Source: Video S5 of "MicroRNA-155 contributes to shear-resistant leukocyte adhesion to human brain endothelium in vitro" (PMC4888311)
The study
The authors raise or lower microRNA-155 in a human brain endothelial cell line (hCMEC/D3), flow human leukocyte lines over the monolayer in a channel slide, and test what this does to firm adhesion.

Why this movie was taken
It is the THP-1 (monocytic line) recording over endothelium transfected with pre-miR-155 (to raise miR-155), without cytokines; a scrambled pre-miR control was filmed separately. THP-1 cells carry the green dye CMFDA; the endothelium is unlabelled and only the green fluorescence channel is shown. Flow is 0.5 dyn/cm² for 5 min, then 1.5 dyn/cm² for 30 s. 10x objective, field 640 × 480 µm, 40 images per min, 5.5 min in total. No printed clock or scale bar. The small green arrowheads are drawn annotations, already present in the first frame, not cells; the caption does not explain them. Flow direction is not stated.

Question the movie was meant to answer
How do THP-1 cells behave on this endothelium under low flow, and does this change when flow is raised?

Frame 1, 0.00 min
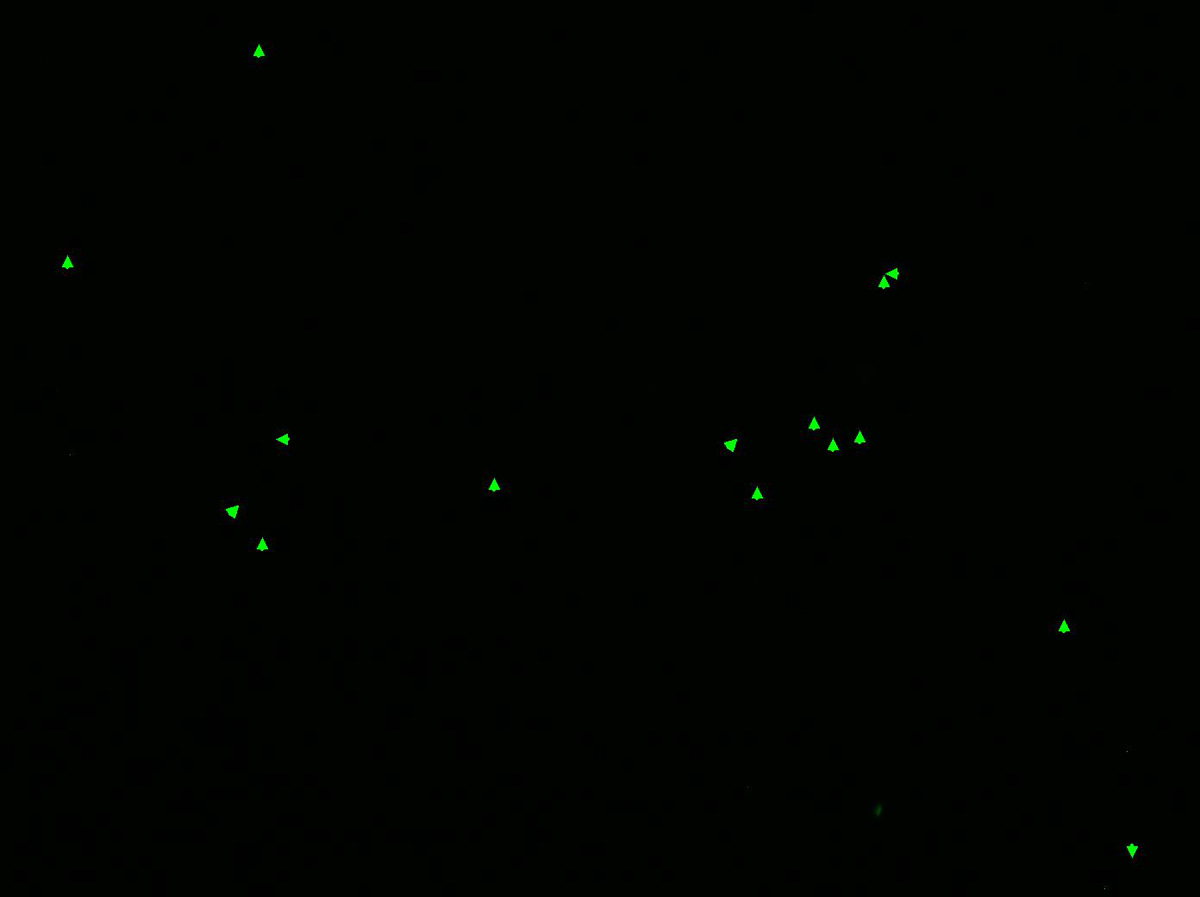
An unlabelled monolayer of human brain endothelial cells lines the channel floor, and THP-1 monocytic cells carrying CMFDA in their cytoplasm are to be perfused over it. In inflamed brain vessels, leukocytes are slowed by brief bonds to the vessel wall, then arrest when integrins such as VLA-4 and LFA-1 hold firmly to endothelial VCAM-1 and ICAM-1. Resting brain endothelium displays little of these ligands, and cytokines normally raise them, along with miR-155. Here miR-155 is raised without cytokines, so the test is whether the microRNA alone can make the endothelium more adhesive, probably by repressing targets that restrain adhesion or inflammatory signalling. Flow at 0.5 dyn/cm² gives monocytes time to form bonds; the step to 1.5 triples the wall shear stress and challenges those bonds.

At the start, the endothelium holds no clearly identifiable THP-1 cell, so accumulation begins from essentially zero. The one faint spot is only about 5 µm across, small for a monocytic cell, and is probably debris or weak autofluorescence. The drawn arrowheads perhaps mark where cells will later attach, but nothing bright lies at their tips yet. The monolayer's integrity cannot be judged in this channel, and any effect of miR-155 needs the scrambled control.

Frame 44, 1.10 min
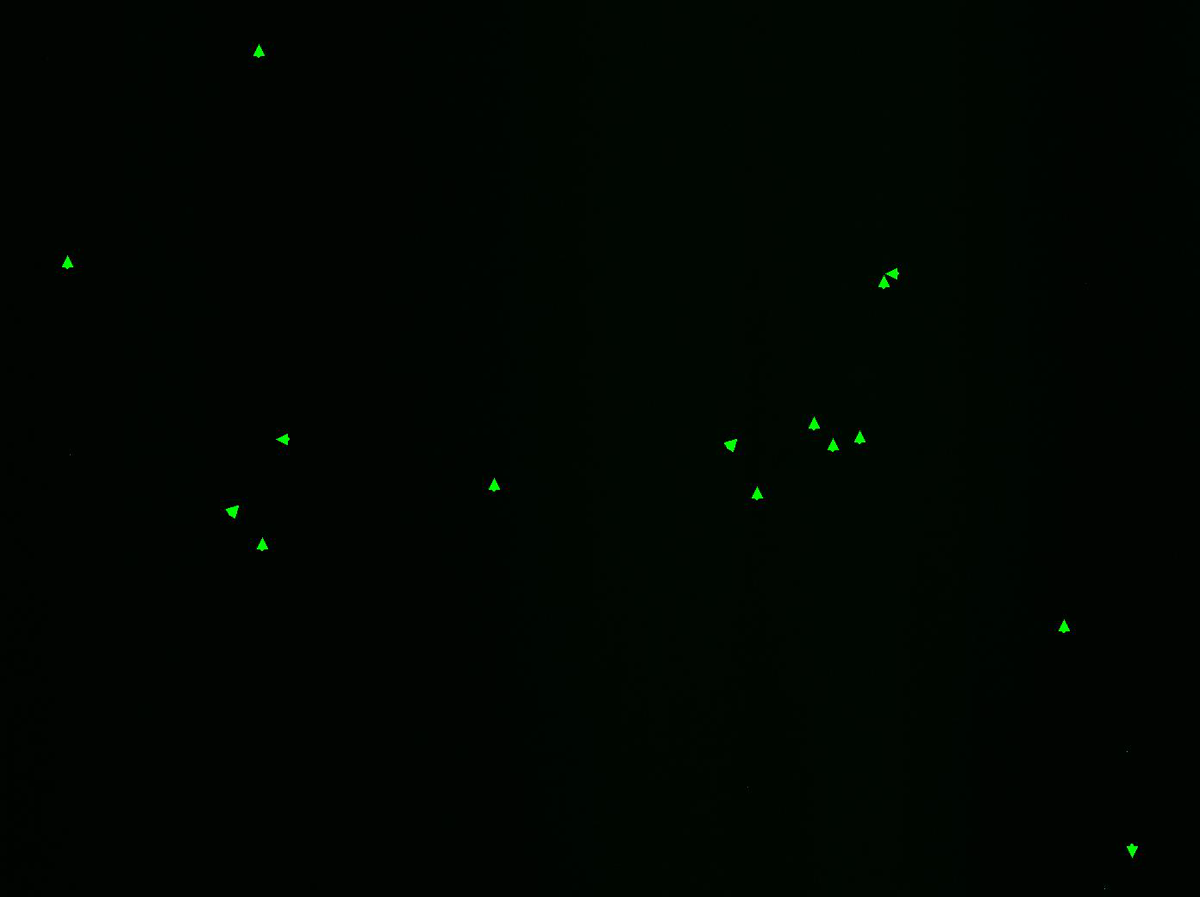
The first THP-1 cells are now probably arriving, but they pass in the fluid stream and none stops on the endothelium. At 0.43 min a bright, straight CMFDA streak about 10 µm wide, close to a monocytic cell's diameter, runs about 240 µm along the field's short axis with both ends in view, and is gone in the next image. Fainter streaks lie the same way at 0.61, 0.74 and 0.77 min, the one at 0.74 min nearly crossing the field. This fits single cells smeared by their speed during one exposure, so flow probably runs along that axis. By 1.10 min a broader diffuse glow, elongated the same way, suggests more cells passing above the focal plane, though released dye could contribute.

Adhesion needs a cell close to the wall long enough for its integrins to bind; fast cells higher in the channel have little chance. The lack of arrest therefore probably reflects few wall encounters so far, and says nothing yet about miR-155.

The early spot was not fixed endothelial autofluorescence: it drifted about 35 µm along the same axis in 12 s and then vanished, so it was more likely a loose particle or a dim cell.

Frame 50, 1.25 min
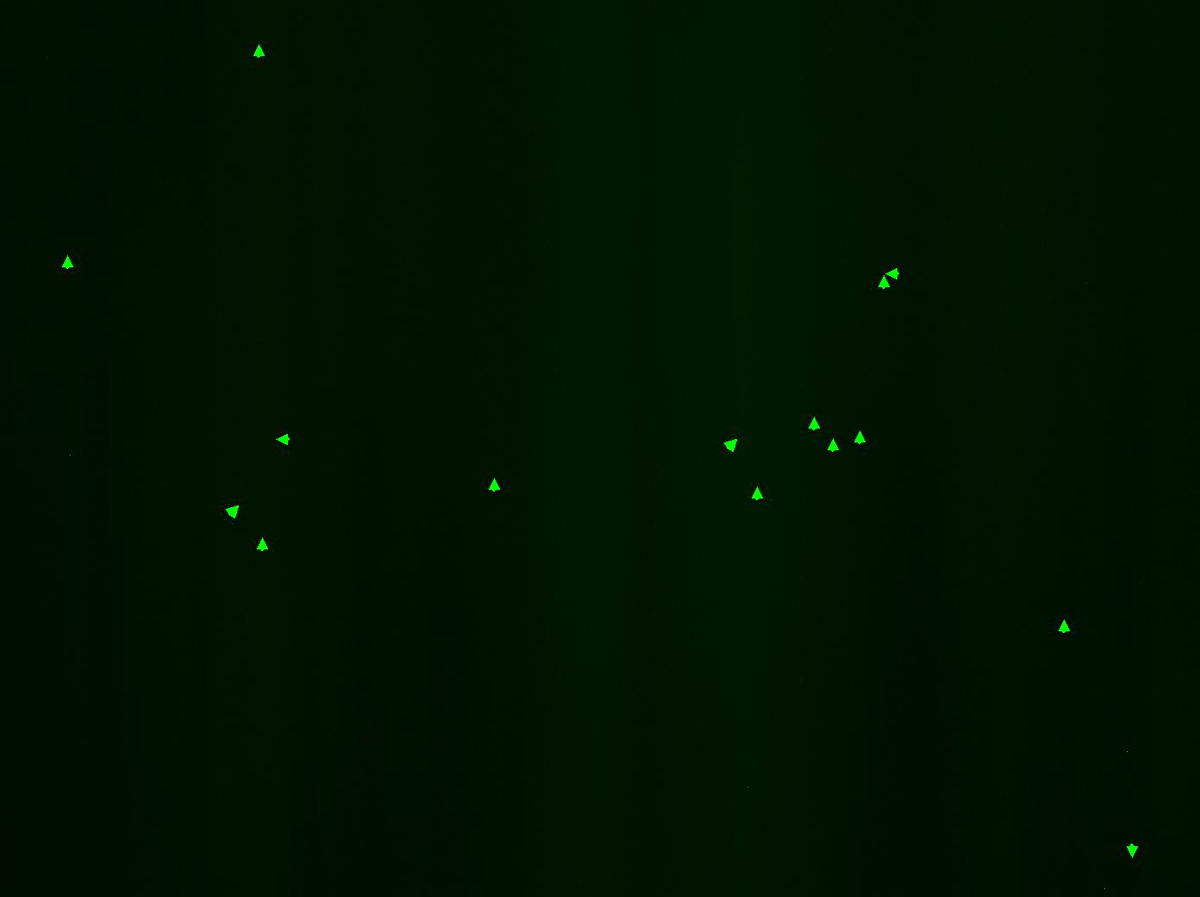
The main body of the THP-1 suspension is probably now reaching this stretch of endothelium, but the cells are still carried in the stream and none has arrested. CMFDA fluorescence first appears over part of the field at 1.10 min, covers the whole field 1.5 s later, and has risen several-fold above that by 1.25 min. It forms broad bands along the suspected flow axis whose pattern changes from image to image, as expected if many out-of-focus cells are smeared by fast transit. Released dye could add to the glow, but would more likely give a smoother, steadier haze.

Supply to the channel thus precedes capture. In parallel-plate flow, velocity falls toward the wall, and suspended leukocytes typically take tens of seconds to sink that far, so a lag before adhesion is expected whatever the endothelium displays. No compact, cell-sized signal stays in place on the monolayer, including at the arrowheads, so the effect of miR-155 on capture remains untested.

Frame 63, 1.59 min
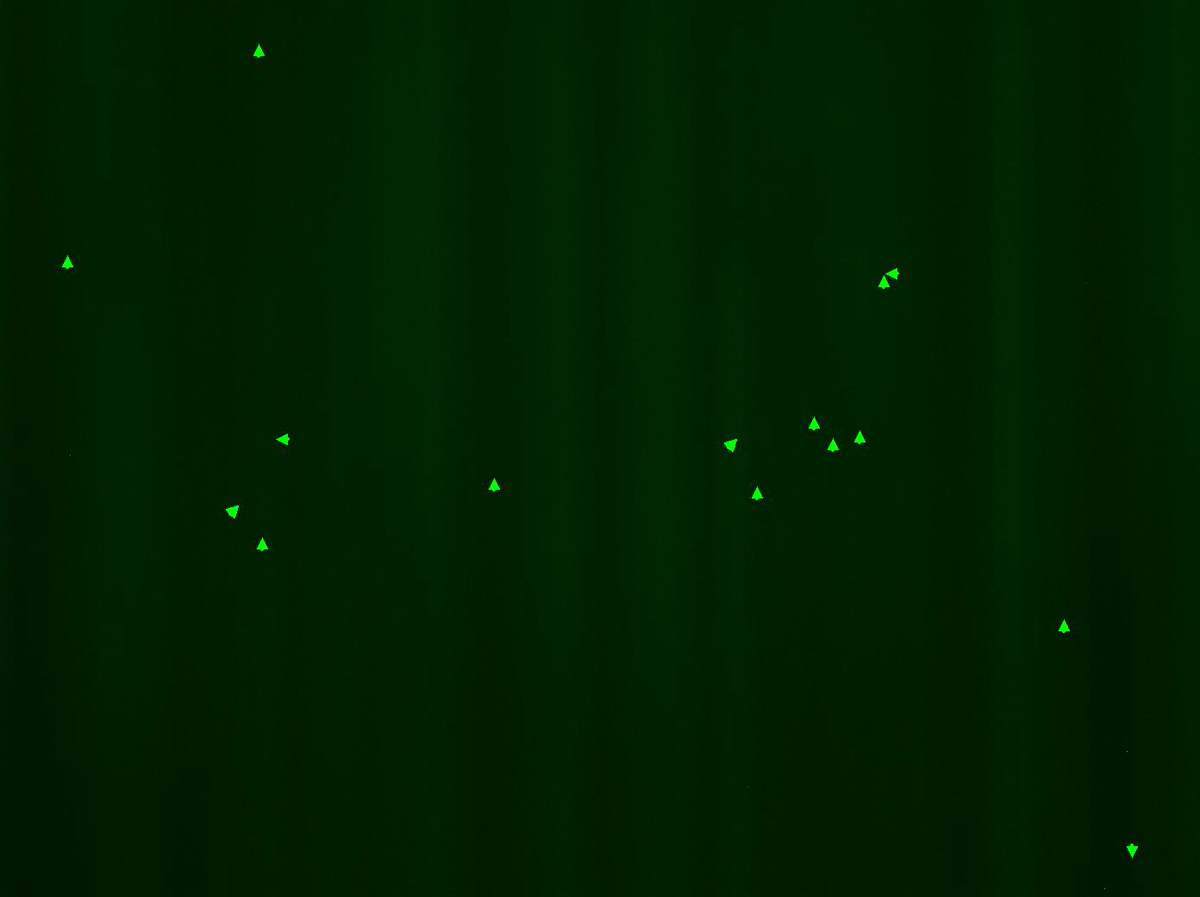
More THP-1 cells are probably entering the channel, but they are still carried above the endothelium and none has arrested. CMFDA fluorescence keeps climbing across the whole field, to well over one and a half times its 1.25 min level by 1.59 min, with only small dips between images. The bands change place between images, so the signal comes from passing cells rather than a growing attached population. Released dye may add to the overall rise, but would not readily explain such shifting bands.

Some bands at 1.59 min are narrower, roughly 15–20 µm across, perhaps because some cells now travel nearer the focal plane as they settle. Even these remain long smears. A cell skimming the endothelium should move much more slowly and leave a shorter, sharper streak, and a firmly bound one should stay as a compact spot in successive images. Neither is visible, including beside the arrowheads, so supply is rising while wall contact, the step at which miR-155 could matter, has yet to be seen.

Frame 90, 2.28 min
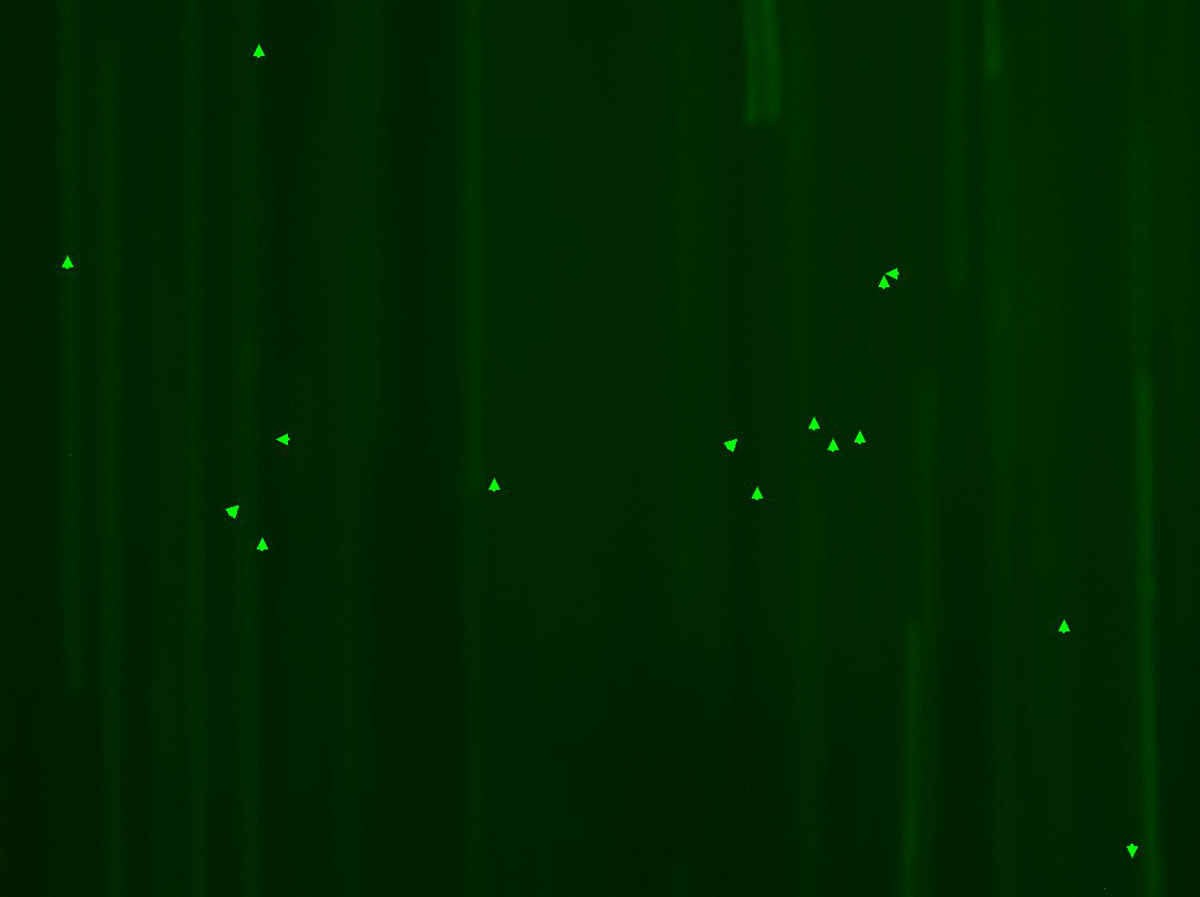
Some THP-1 cells are now probably sinking into the slower fluid near the endothelium, the step that was missing so far, but none has arrested. From about 1.82 min, narrower and brighter CMFDA streaks with definite ends join the broad bands, and by 2.15 min several appear at once. One of these has both ends within the field and is roughly 165 µm long and 10 µm wide, as expected for a single cell near focus moving more slowly than cells whose smears cross the whole field. At 2.28 min two streaks lie side by side and end level, perhaps a pair of cells travelling together.

With images every 1.5 s, that one cell moved at about 110 µm/s or more. Leukocytes rolling on selectins or VCAM-1 typically move far more slowly, so it was probably carried freely near the wall. No streak recurs as a stationary spot, at the arrowheads or elsewhere. Encounters with the endothelium are becoming possible, but firm capture on the miR-155-raised cells has not begun.

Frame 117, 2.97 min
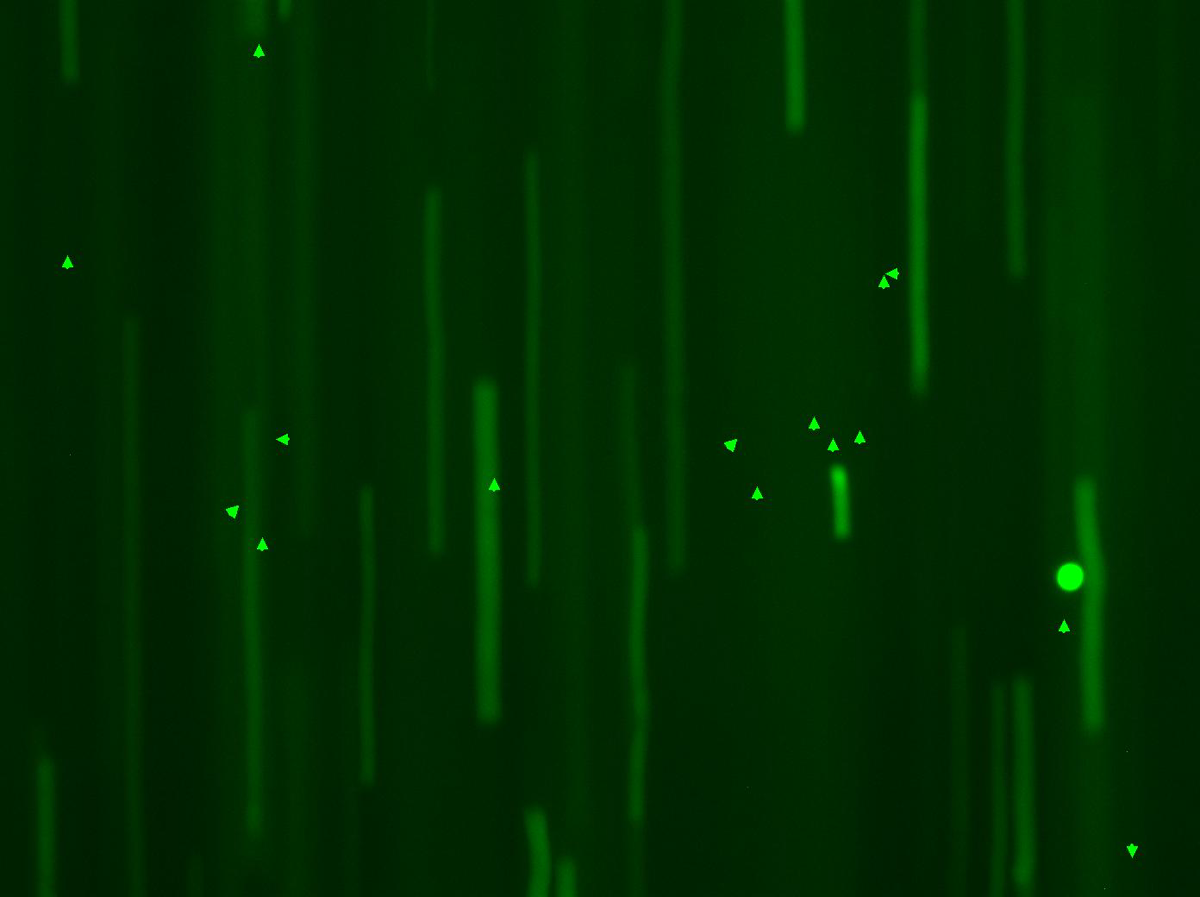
The miR-155-raised endothelium has now captured and kept its first THP-1 cell, after others only paused. At 2.56 min a compact cell appears, moves about 23 µm by the next image and is then gone; at 2.66 min another ends a long streak in a bright spot, but is not held 1.5 s later. These were probably brief tethers. The lasting capture is a round CMFDA-bright cell about 15 µm wide, first present at 2.71 min. It moves about 18 µm along the flow axis between 2.74 and 2.87 min, averaging roughly 2 µm/s, then only about 1 µm by 2.97 min. Reversible bonds probably braked it before firmer ones, perhaps integrin-mediated, took hold, although rolling and sliding look alike here. Its path suggests flow runs toward the single arrowhead just ahead of it. Whether this is stable arrest or a pause remains open.

More THP-1 cells now travel near the endothelium, as most in-focus streaks have definite ends. One smear at 2.97 min, beside the arrowhead cluster, is only about 40 µm long, so that cell is probably slowing through wall contact. Nearly all the others pass without stopping: contact is now common, but lasting capture is rare. A single capture cannot be credited to miR-155 without the control.

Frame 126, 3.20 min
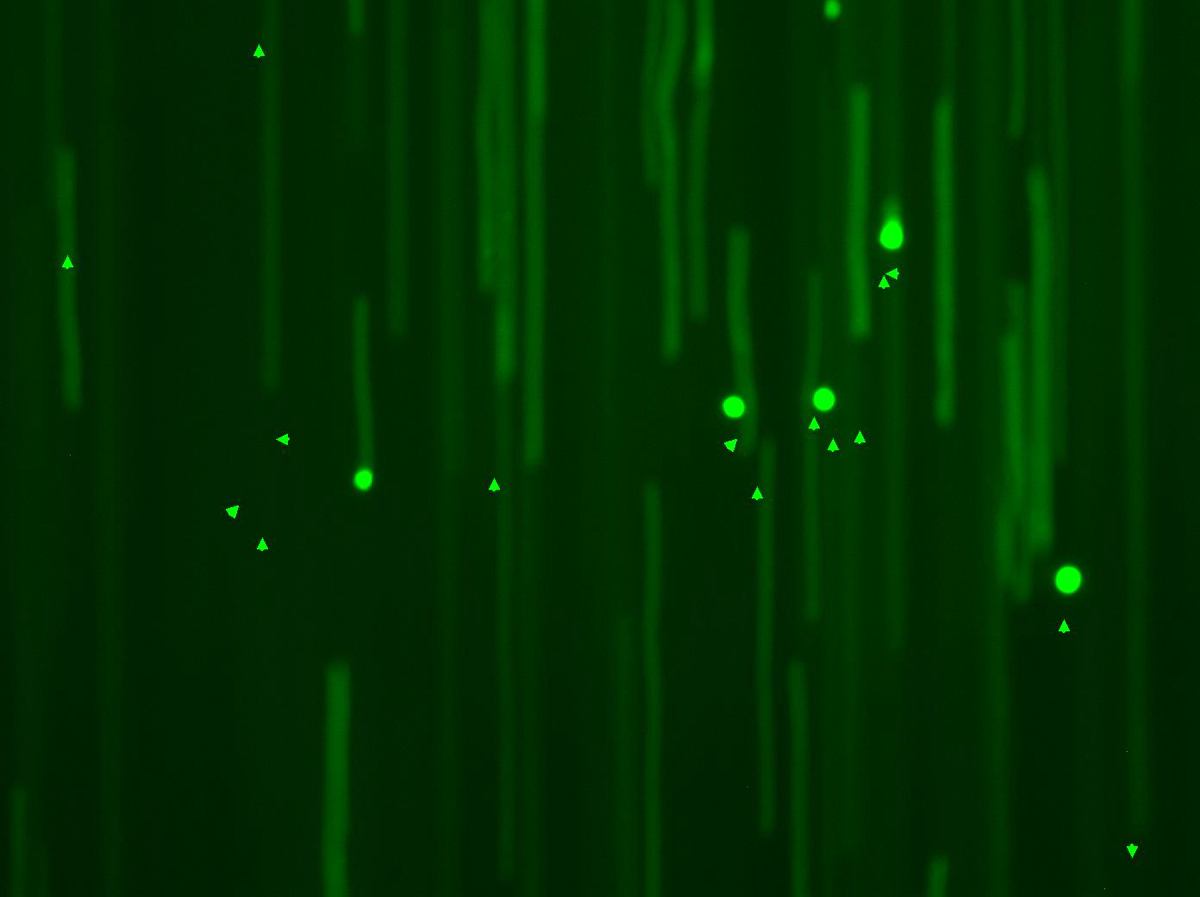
Capture on the miR-155-raised endothelium has sped up, and several THP-1 cells are braked within a single exposure. The first captured cell has crept only about 1–2 µm in 14 s, supporting firm adhesion. A second is already round at 3.15 min, only some 10 µm beyond the end of a fast streak in its lane 1.5 s earlier, and shifts about 2 µm by 3.20 min. Its neighbour ends a roughly 80 µm streak in a bright spot at 3.17 min, then travels only about 13 µm further, so bonds probably formed abruptly and then slid or rolled before tightening. By 3.20 min two more cells have bright downstream ends with upstream tails, as if just caught. Their hold is untested.

Other contacts fail: the cell smeared at 2.97 min was probably carried about 125 µm on by the next image, and one streak at 3.04 min is brightest upstream, perhaps a brief tether that broke. Bound cells now lie just beyond arrowhead tips, so the arrowheads probably mark capture sites. Captured cells remain round, without visible spreading. More wall encounters could explain the faster capture, so miR-155's role still needs the control.

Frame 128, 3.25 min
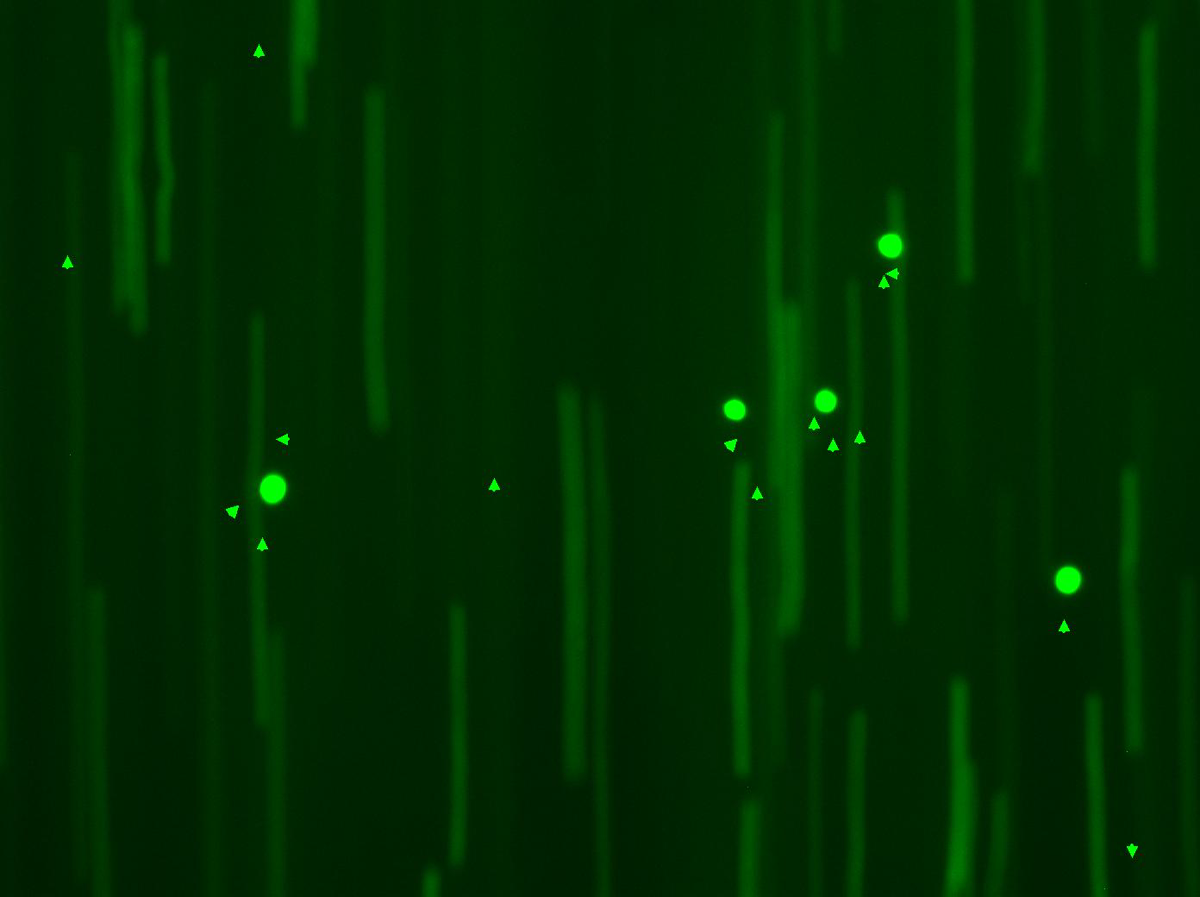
The miR-155-raised endothelium is now sorting its contacts: some THP-1 cells hold firm, while others are let go within seconds. Of the two cells that looked just caught at 3.20 min, one shifts about 5 µm in the next 1.5 s, then about 1 µm, so its early bonds probably slipped before firmer ones, perhaps integrin-mediated, took the load. The other is gone by 3.22 min, and a bright streak in the same lane downstream may be that cell carried off.

A further cell slows upstream, leaves a streak brightest at its upstream end, and does not stay, as expected if a brief tether broke. In contrast, a new cell appears already round at 3.25 min beside a previously empty group of arrowheads, bringing the bound total to five.

The three earlier captures creep only 0–2 µm, so their adhesion holds at this shear. Capture thus seems to depend on bonds multiplying before the first ones fail; whether miR-155 shifts that balance needs the control.

